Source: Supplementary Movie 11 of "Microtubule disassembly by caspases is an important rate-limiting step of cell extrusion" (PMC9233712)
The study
The authors film the pupal notum of living Drosophila, a single-layer epithelium on the back of the thorax. In its midline many cells are expelled (cell extrusion), mostly depending on caspases. They ask which cell components change during extrusion.

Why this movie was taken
It follows microtubules with a second type of label, mCherry-tagged human α-tubulin, alongside other microtubule markers. By the genotype table, pupae carry E-cad-GFP (knock-in, cell junctions) and UAS-human-αtubulin-mCherry driven by pnr-Gal4, about 16 h after pupal formation; no drug or injury is mentioned. Three panels: left, overlay, apparently E-cad in magenta and tubulin in green; middle, E-cad alone; right, tubulin alone. Live confocal imaging, probably a local projection of apical planes. Scale bar 5 µm. The clock reads 00:00 in both the first and last frames supplied, so it cannot be used; the frame interval is not stated. Which cell extrudes is not labelled in these frames.

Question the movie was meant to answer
How, if at all, does the tubulin signal in a cell and its neighbours vary during extrusion, compared with the cell's apical outline?

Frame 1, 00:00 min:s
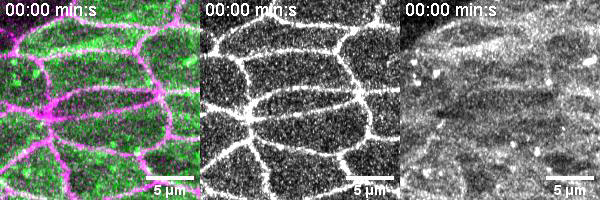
The pupal notum is a single sheet of epithelial cells, held together near their apical surface by E-cadherin junctions coupled to contractile actomyosin. Beneath this belt, microtubules normally form an apical network that supports cell shape and transport. When a midline cell is expelled, its apical outline shrinks while neighbours stay attached and close over it, so the sheet remains sealed. In this tissue extrusion mostly requires caspases, and the experiment asks whether the microtubules change along with the closing outline. Tagged α-tubulin reports both polymer and free subunits, so a local rise or fall probably reflects microtubule density but does not prove it.

For now the epithelium is intact: E-cadherin traces unbroken contacts around every cell. Several cells are stretched along one shared axis, and the narrowest, a lens about 11 µm long and under 3 µm wide, tapers into a cadherin-rich meeting point of several cells. It is the likeliest candidate for extrusion, though this is a guess from shape. Its tubulin signal is already lower than in most neighbours, while a cell two rows away carries a dense tubulin band along its junction. The narrow cell may have begun losing apical microtubules, but uneven Gal4-driven expression or a nucleus near the imaged plane could also make it dim.

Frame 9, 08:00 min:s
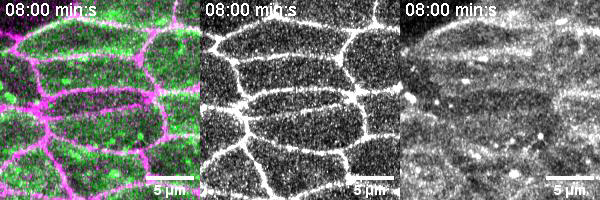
Over eight minutes the candidate cell barely closes. Its apical outline stays about 11 µm long and 2–2.5 µm wide, any narrowing is within frame-to-frame variation, and its E-cadherin belt remains continuous with every neighbour. If this cell is going to be expelled, it has not yet entered constriction.

Its tubulin stays steadily low, at roughly 70% of the average in the cells on either side, and doesn't fall further. This persistence argues against a passing fluctuation, but a constant difference may simply reflect weaker transgene expression. The flanking cell nearer the banded one gives a contrast: it opens a dark patch about 5 µm long and 1.6 µm wide at 05:00–06:00, which shrinks by 08:00. E-cadherin's cytoplasmic haze dims there too, so a nucleus or another organelle probably rises briefly into the imaged plane. Two rows away, the cell keeps its tubulin band along the junction, so the tissue has not lost signal uniformly.

Bright tubulin-mCherry spots, conspicuous in the neighbour at the tapered end, change place and shape from minute to minute. They are probably mobile endolysosomes, since mCherry resists lysosomal proteases (PMC10085801), rather than microtubule bundles.

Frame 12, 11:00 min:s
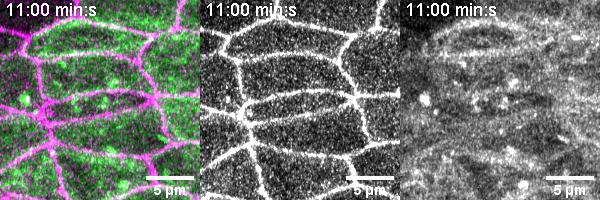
The candidate cell still isn't constricting. Its apical outline stays about 11 µm long and roughly 2.5 µm wide, no narrower than before, and its E-cadherin belt is unbroken, so either it remains in a slow phase before extrusion or it is not the cell that will leave.

What changes is inside it: tubulin-mCherry puncta become prominent from 10:00, and two irregular clusters are present at 11:00. These probably are label-filled endolysosomes moving into the apical plane, not a rebuilt microtubule network, because the signal between them stays low, especially toward the end away from the cadherin-rich meeting point. They raise the cell's average tubulin signal and could mask depletion of polymer.

The other flanking cell, on the side away from the banded cell, now shows a dim patch near its far end at 09:00 and again at 11:00. Both flanking cells have therefore dimmed locally without shrinking, and nuclear position or focal depth could explain such patches. Two rows away, junction-associated tubulin still surrounds a dimmer centre, without any comparable loss.

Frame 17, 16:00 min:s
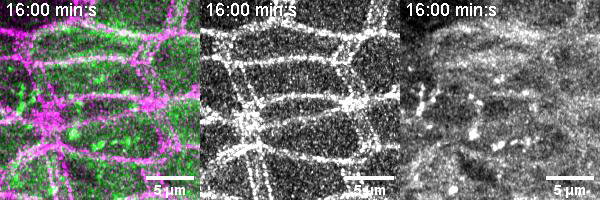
The candidate cell may be starting to close from one end. From about 13:00 its tip is drawn into the cadherin-rich meeting point, where E-cadherin becomes denser and more patchy, and its outline shortens from about 11 to 10 µm by 15:00. Its width stays near 2.5 µm, so this is a slight loss of junction length, probably driven by actomyosin, and not yet rapid constriction. The doubled junctions at 16:00 reflect tissue movement during acquisition, so that frame cannot test further closure.

Between its puncta, the cell's tubulin remains low, most clearly from 13:00, while a thin tubulin line often follows its border with one neighbour. That favours a sparse apical network over passing focal variation, though a nucleus could still exclude label. Puncta peak at 15:00 in this cell and in the two cells beside it, so they aren't specific to extrusion.

Two rows away, the dim tubulin centre fills in from 12:00 without matching shrinkage, so dimness alone doesn't predict closure.

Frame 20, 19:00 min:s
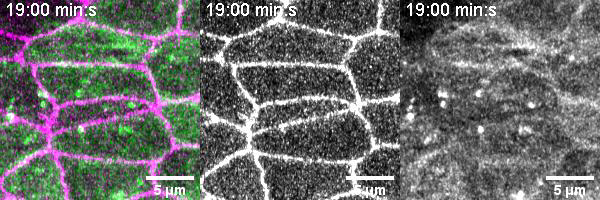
The candidate cell doesn't continue closing. Once the junctions are sharp again at 17:00, its outline is still 10.5–11 µm long and about 2.5 µm wide. By 19:00 its end at the cadherin-rich meeting point is blunt, and the dense E-cadherin there has spread into short, separate contacts. I read the earlier shortening as the start of closure, but it now looks more like local junction rearrangement: the cell has swapped a tapered tip for a blunt end, about half a micrometre shorter, without a clear loss of apical area.

Its tubulin between puncta stays low, at nearly three quarters of the average in the flanking cells, the same contrast as at the start. There is therefore no progressive depletion. Two rows away, tubulin gathers into streaks near one end at 18:00, then breaks up around a dark gap at 19:00 while that cell keeps its outline. Apical microtubules there are probably reorganising, or shifting in and out of the imaged plane, without extrusion.

The puncta, chained or branched at 16:00 in several cells, are mostly compact and separate by 19:00, which fits mobile endolysosomes better than stable bundles.

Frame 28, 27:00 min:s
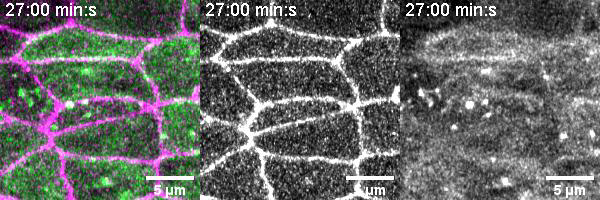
No cell commits to extrusion in this interval. The candidate cell stays about 10–10.5 µm long and 2–2.5 µm wide, and its blunt end is now bounded by a dense, fairly continuous E-cadherin contact instead of separate short ones. Its neighbours have probably consolidated that junction, which fits local rearrangement better than closure. Its tubulin between puncta fluctuates around three quarters of the flanking level, lowest at 25:00 and highest at 27:00, with no progressive depletion.

The clearest change is in the large cell beyond the one two rows away. Its tubulin falls from about 80% to 60% of the surrounding level, without constriction, and its cytoplasmic E-cadherin haze fades as well. It may be dismantling its interphase array to divide, or its apical surface may be leaving the imaged plane.

Two rows away, tubulin fills much of the dark gap and builds a broad band along one long border, strongest at 25:00–26:00 and thinner at 27:00, so apical microtubules have probably regrouped near the junction, or shifted in focus.

The cell on the candidate's other side shortens by about a micrometre after 24:00 as its far end flattens. It was dim at 23:00, but it is too early to link that dimness to closure.

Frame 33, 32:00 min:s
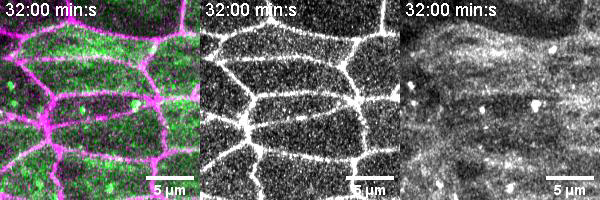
The sheet still shows no cell being expelled, but one is probably preparing to divide. The large cell beyond the one two rows away now has only about half the surrounding tubulin, with a sharp edge, and its border bulges smoothly into its neighbour from 29:00–30:00. Rounding together with loss of the interphase microtubule array suggests mitotic entry, though the cell is cropped.

The candidate stays roughly 10.5–11 µm long and 2–2.5 µm wide, and its blunt end keeps a dense E-cadherin contact. The cell on its other side regains most of its length, so its earlier shortening was reversible fluctuation, not the start of closure.

The candidate's tubulin remains low between puncta, while signal persists along its border with the brighter neighbour. The cell on its other side is also rather dim, and neither shrinks. Low apical tubulin alone still doesn't predict constriction over this interval.

Two rows away, the band spreads into several streaks along the cell's long axis by 31:00–32:00. Microtubules there are probably aligned with cell elongation, as in fly embryonic epidermis, where their alignment follows cell shape (PMC5093320).

In the cell at the candidate's blunt end, puncta gather into larger clusters at 30:00–31:00, then separate, again resembling mobile endolysosomes.

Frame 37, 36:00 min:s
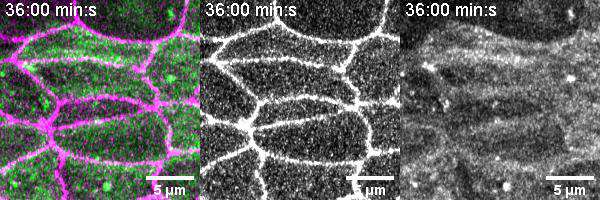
The sheet remains sealed and no cell is being expelled, though the candidate's interior now stands out more clearly as tubulin-poor. Its bright puncta fade or leave the imaged plane, and by 36:00 a dim centre lies between brighter borders. Its cytoplasmic E-cadherin haze stays level with that of other cells, so a nucleus filling the plane is less likely, and apical microtubules are probably sparse there. Its outline is about 10.5 µm long at 36:00, at the short end of its earlier range, which one frame can't separate from fluctuation.

The dimness isn't unique. The cell on its other side also has a dark interior, especially toward its far end, which bulges outward instead of constricting. The opposite flanking cell opens a dim patch about 6 µm long at 34:00, where E-cadherin haze dims too, as expected for an organelle. The large rounded cell beyond the one two rows away is darker still, with a faint central tubulin cloud by 36:00, as expected early in mitosis.

E-cadherin at the candidate's blunt end becomes faint and diffuse at 34:00 while concentrating at the adjoining vertex, then forms a thinner, continuous contact by 35:00–36:00, so this junction is still remodelling.

Two rows away, streaks along the long axis persist, favouring an organised microtubule array over a brief focal shift.

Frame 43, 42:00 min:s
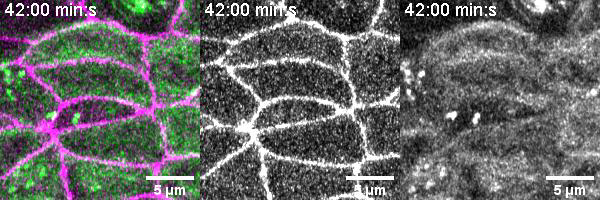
The candidate's tubulin falls and its outline begins to close at about the same time. Its junction-to-junction length shortens steadily from about 11 to 10 µm, its perimeter from about 25 to 23 µm, and its far tip draws back slightly from the vertex, leaving a short, E-cadherin-rich contact between the flanking cells. Width hardly changes. Over the same minutes its tubulin between puncta drops from about 68% to 60% of the flanking level, while its E-cadherin haze barely changes, which fits thinning of apical microtubules better than a nucleus entering the plane. Which change comes first can't be resolved. Two bright puncta lie within and beside its blunt end at 42:00, probably endolysosomes rather than polymer.

The large, rounded, tubulin-poor cell beyond the one two rows away gains an intense central tubulin structure at 41:00–42:00, very probably its mitotic spindle. Its border, which bulged into its neighbour until 39:00, flattens at the same time. The neighbour's own border therefore arches into a dome as the pressure from the rounded cell eases or as division begins to draw the border inward. That cell also went dark earlier, but it rounded and kept its broad outline, while the candidate darkens and narrows to a smaller outline.

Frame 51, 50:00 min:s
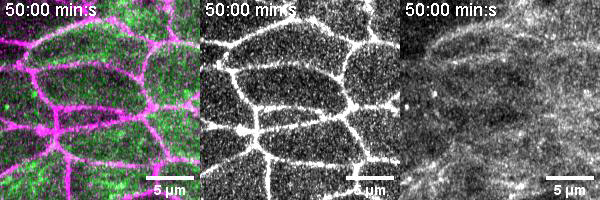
The candidate cell is now clearly closing, mainly from its far end. Its junction-to-junction length falls from about 9.3 µm at 43:00 to 8 µm at 46:00–49:00 and near 7.3 µm at 50:00, and its apical area from about 21 to 13 µm². E-cadherin marks a lengthening contact between the flanking cells beyond the receding tip, so they close over it while the belt stays sealed. This exceeds any earlier fluctuation.

Its tubulin keeps falling as the outline shrinks, to a little over half the flanking level from 43:00, and scattered puncta at 46:00–48:00 are gone from its interior by 50:00. Loss of apical microtubules and closure therefore proceed together. The flanking cell toward the domed cell also darkens at 49:00–50:00, without shrinking, while the other one brightens slightly.

The cell with the spindle very probably divides. Its border notches inward beside the bright tubulin at 43:00–45:00, as expected for a cleavage furrow, and the domed cell's apex is drawn toward the notch. A rounded, tubulin-poor lobe on one side refills with label by 48:00–50:00, probably a daughter rebuilding its interphase array.

The cell beyond the candidate's far end also rounds up, but it keeps its tubulin, so altered tension is likelier than mitosis.

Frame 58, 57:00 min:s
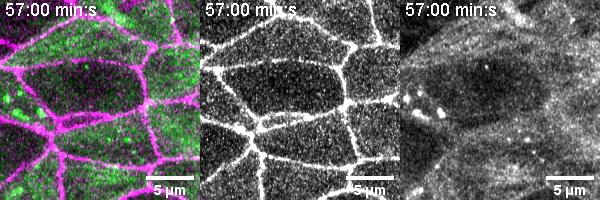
The candidate cell is now committed to closure. Its outline shrinks from about 7 to 5 µm long and from roughly 1.6 to 1 µm in mean width, and its area halves from 11 to 5 µm², fastest after 54:00. The contact between its flanking cells lengthens beyond the receding far tip, and its border with the blunt-end neighbour shortens too. E-cadherin still encloses it, so neighbours are replacing its apical area without opening the sheet, probably through actomyosin contraction.

Its tubulin drops again at 51:00–52:00, to about 40% of the level in the flanking cell away from the domed one. Blur from brighter neighbours would raise the signal of so thin a cell, so this loss is probably real and accompanies the closure.

The flanking cell toward the domed cell is probably entering mitosis. From 51:00 it widens, growing from about 53 to 66 µm², and its tubulin fades across the whole cell. A round void about 4 µm across appears at 55:00–56:00, dark for both labels, then blurs, probably its nucleus passing through the imaged plane. Its darkening goes with expansion, the candidate's with constriction.

A tubulin rod forms beside the domed cell's apex by 56:00, where the earlier furrow ended, probably a midbody or bundle between daughters. Puncta enlarge in the blunt-end neighbour, probably endolysosomes.

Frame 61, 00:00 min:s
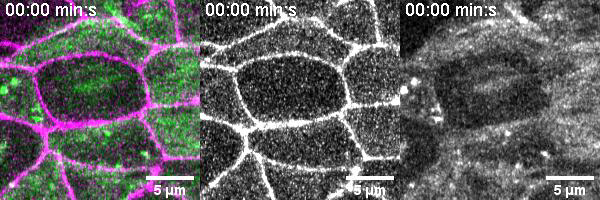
The candidate cell completes its apical closure, so this is the extruding cell. A slit under 1 µm wide remains at 58:00. By 59:00 its opposing E-cadherin borders have merged into a thick band, which persists at 60:00 (the clock wraps to 00:00). The flanking cells now appear to meet there with the sheet sealed, though a remnant below resolution and the cell body's departure can't be judged. Tubulin doesn't accumulate at the closing site: it is weaker along the merged band than along the neighbouring stretch of contact. A microtubule cable in the neighbours therefore isn't evident here. The label can't say whether the lost microtubules permitted closure or were lost along with it.

The flanking cell toward the domed cell continues toward mitosis. It shortens and widens into a smooth oval, while diffuse central tubulin at 58:00–59:00 becomes elongated streaks by 60:00, resembling an assembling spindle in a cytoplasm cleared of interphase microtubules. Its apical area has grown from about 51 µm² at 50:00 to 73 µm², more than the roughly 13 µm² the extruding cell gave up, so its rounding does more than fill the vacated space. It also shows that low tubulin is not specific to extrusion.

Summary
The notum stays sealed because E-cadherin junctions, coupled to contractile actomyosin, let neighbours close over a departing cell. Microtubules normally fill the apical cytoplasm beneath this belt. For about 35 minutes the candidate cell held its apical area near 25 µm², apart from a small shortening at 13:00 as its tapered end became blunt. Closure then began slowly: perimeter and length fell from about 36:00, the far tip visibly retracted from 40:00–43:00, and area was about 21 µm² at 43:00, 13 µm² at 50:00 and 5 µm² at 57:00. By 59:00 the opposing E-cadherin borders had merged into a thick band, still present in the last frame (60:00 after the clock wraps). The cell body's departure lies outside this view. Meanwhile a large cell at the edge of the field lost its interphase tubulin, rounded, formed a spindle-like structure (41:00–42:00), furrowed (43:00–45:00) and refilled, so it very probably divided. One flanking cell darkened from 49:00, widened, and held spindle-like streaks by 60:00.

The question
The movie gives a fairly clear descriptive answer. The extruding cell's tubulin, ignoring puncta, was already about 70–75% of the flanking level until 32:00. It fell to 65% at 37:00–39:00, 60% at 40:00–42:00 and just over 50% at 43:00–45:00, then dropped again at 51:00–52:00. The decline starts somewhere between 27:00 and 36:00 and the outline's between 35:00 and 42:00, so depletion accompanies the onset of closure or slightly precedes it; noise and the early low baseline leave the order open. Cytoplasmic E-cadherin haze in this cell did not fall, so nuclear exclusion or focus alone doesn't explain the loss. A companion movie from the same study, following another extruding cell, shows the same pairing of falling microtubule-channel signal and slowly shrinking area. Neighbours had no common response: one darkened as it entered mitosis, the other brightened slightly, and no tubulin gathered at the closing site. Low tubulin is not sufficient for closure, since the cell at the blunt end was about as dim throughout the slow phase and did not extrude. One cell cannot establish cause.

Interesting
First, two cells near the extruding one lose apical tubulin for mitosis, yet they round or widen while it constricts. Microtubule loss may therefore permit shape change whose direction depends on other forces, such as mitotic rounding pressure; this is a guess. Imaging myosin and tubulin together, with mitosis blocked or microtubules severed in single cells, would test it.

Second, the flanking cell enters mitosis as its neighbour closes, and gains more area (about 22 µm²) than was vacated after 50:00 (about 13 µm²). Extrusion might favour mitotic entry, or widening might help compress the dying cell; but the extruding cell was shrinking at least ten minutes before that widening, and coincidence is equally possible. Cdk1 reporters across many extrusions would test the link.

Third, mobile tubulin-mCherry puncta cluster and disperse in several cells. They are probably endolysosomes holding mCherry, which resists lysosomal proteases (PMC10085801), with moderate confidence. They briefly raise this cell's average signal (10:00–12:00, 15:00) and can hide its depletion, so they should be masked before measuring microtubules. Co-imaging Lamp1, or a GFP-tagged tubulin, would test this.

